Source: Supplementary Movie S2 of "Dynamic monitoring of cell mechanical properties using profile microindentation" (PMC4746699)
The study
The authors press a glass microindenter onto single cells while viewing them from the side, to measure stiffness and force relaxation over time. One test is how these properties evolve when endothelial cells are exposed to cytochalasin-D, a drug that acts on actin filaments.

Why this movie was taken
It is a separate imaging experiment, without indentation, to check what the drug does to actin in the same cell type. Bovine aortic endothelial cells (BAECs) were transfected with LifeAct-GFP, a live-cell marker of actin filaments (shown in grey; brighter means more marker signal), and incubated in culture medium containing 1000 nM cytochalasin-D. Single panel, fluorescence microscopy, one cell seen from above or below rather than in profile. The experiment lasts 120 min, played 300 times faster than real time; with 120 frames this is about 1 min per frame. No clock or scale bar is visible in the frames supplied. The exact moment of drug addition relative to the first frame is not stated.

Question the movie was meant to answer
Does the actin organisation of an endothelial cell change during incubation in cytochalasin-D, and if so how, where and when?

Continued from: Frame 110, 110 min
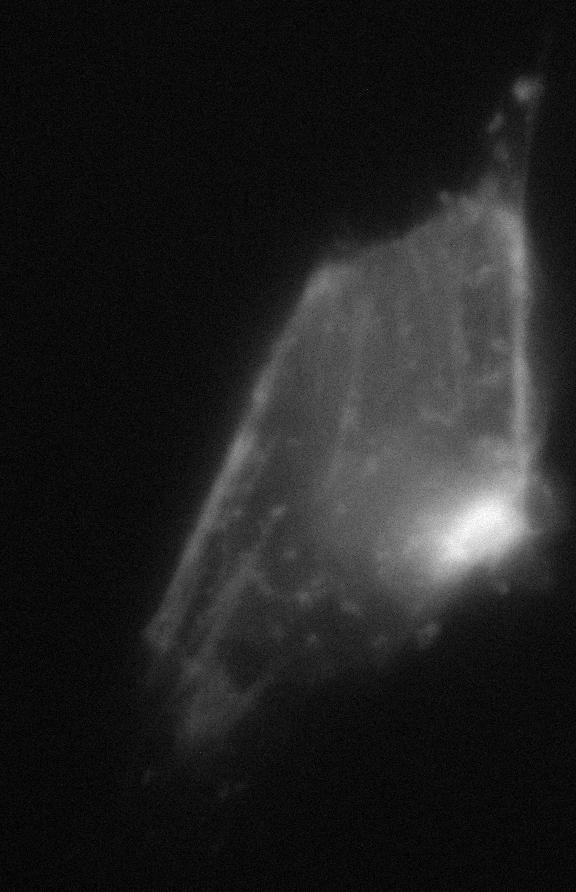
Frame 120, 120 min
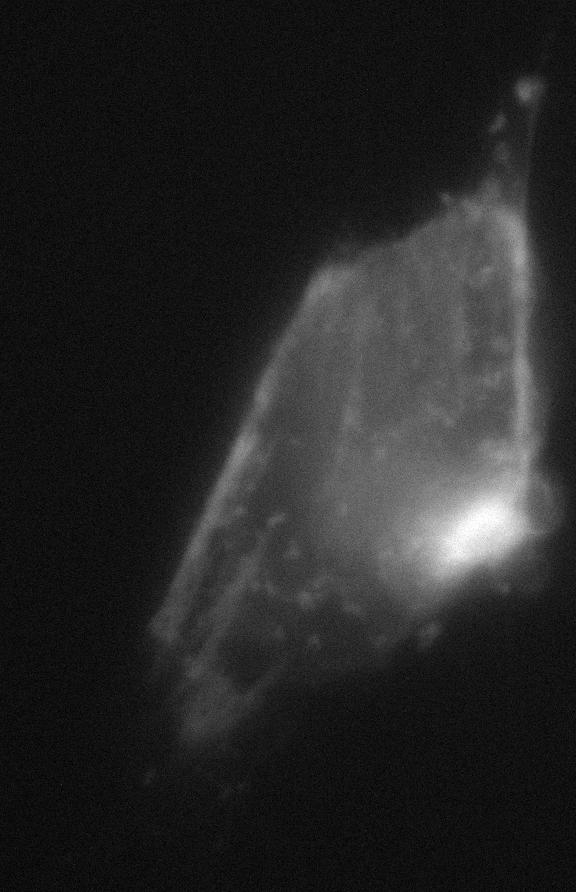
The cell ends the movie still anchored and under tension, but one anchorage is slipping faster than before. The fringe-side corner of the cable opposite the mound draws inward by about 2% of the cable's length from 110 to 120 min, after correction for the cell's overall shift, so that adhesion is still yielding under myosin II's pull. Both surviving cables stay continuous and the mound holds its place. The central lengthwise fibre fades a little toward the mound by 120 min, but earlier fibres returned after similar fading, so loss is unproven.

The bulge at the mound's corner keeps showing a LifeAct rim, as it has since about 99 min. It is probably a long-lived, actin-lined bleb, and capped barbed ends could be hindering its retraction.

Overall, this cell's main response was early, one-ended cortical compaction, largely complete by about 34 min. It was accompanied by withdrawal of actin from the tail base by 49 min, and followed by slow, late slippage at one corner. That fits cytochalasin-D weakening the cortex while sparing most anchored bundles, but without an untreated cell or known addition time, the drug's role remains unproven.

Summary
Endothelial cells balance myosin II tension in actin bundles and cortex against adhesions, while filament turnover repairs the network. Cytochalasin-D is known to cap barbed ends and limit that repair.

At 0 min the cell is spread, with LifeAct-rich bundles along its flanks. From about 3 min, actin at the end opposite the tail withdraws, and by 22 min the fringe-side bundle of one flank has collected into a mound. LifeAct in the mound's region rises by about a quarter while the whole-cell total falls slightly, and a thin, adhered margin stays behind, so myosin II probably compacted existing filaments above it.

Compaction was largely complete by about 34 min. Meanwhile the tail base lost its bundle: by 49 min the tail, still fixed at its tip, held mainly a thin strand and puncta, and the surviving flank cable ended in a shoulder. The opposite cable shortened by about a tenth overall, mostly after 65 min and fastest near the end, as its fringe-side corner slipped. Between 85 and 100 min a gap widened in the fringe. Both surviving cables remained continuous at 120 min.

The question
Partly answered. Actin organisation clearly changes during incubation: comparing 0 and 22 min shows a flank bundle and the end opposite the tail replaced by a dense mound and a dim fringe. The mound is more compact at 65 min and similar at 100 and 120 min. Slower changes affect the tail base (0, 22, 34 and 49 min), the opposite cable (0, 65 and 120 min) and the fringe (85 and 100 min). The response is therefore mainly local and early, without cell-wide collapse into foci. In the companion movie at 500 nM, by contrast, small foci brighten across a different cell during the second hour, so such foci would be recognisable. In chick fibroblasts, a related drug, cytochalasin B, dispersed stress fibres into patches within 30 min (PMC4847871).

The movie does not establish that cytochalasin-D caused the changes. There is one cell, no vehicle control and no known addition time; the 500 nM cell is not an untreated control. Whole-cell LifeAct falls by about a third over two hours, but shifting focus, mound saturation and possible bleaching prevent measurement of filament loss.

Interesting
1. The dense cortex slid past puncta that kept their places in the thin layer. The cell may have mechanically separable upper and adhered actin layers. I am confident of the relative motion, less of the layering. Confocal stacks with paxillin and myosin II markers, with and without blebbistatin, would test it.

2. The fringe-side bundle collapsed within about 20 min and the tail base lost its bundle by 49 min, while the opposite cable lasted two hours with a corner that slipped ever faster. Bundles may differ in anchorage, crosslinking or turnover. The contrast is clear, its cause unknown. Photobleaching recovery on each bundle, traction-force maps, and vehicle-treated and washout cells could separate these.

3. Bulges on this cell last far longer than ordinary blebs. One at the fringe-side corner persists for about an hour, and one beside the mound appears near 24 min and is still present at 120 min, with a LifeAct rim seen repeatedly from about 99 min. Retraction may be slowed by capped barbed ends, or pressure from the mound may keep the second inflated. I am moderately sure they are blebs and unsure why they last. Membrane and myosin II markers, timed drug addition and blebbistatin would help.

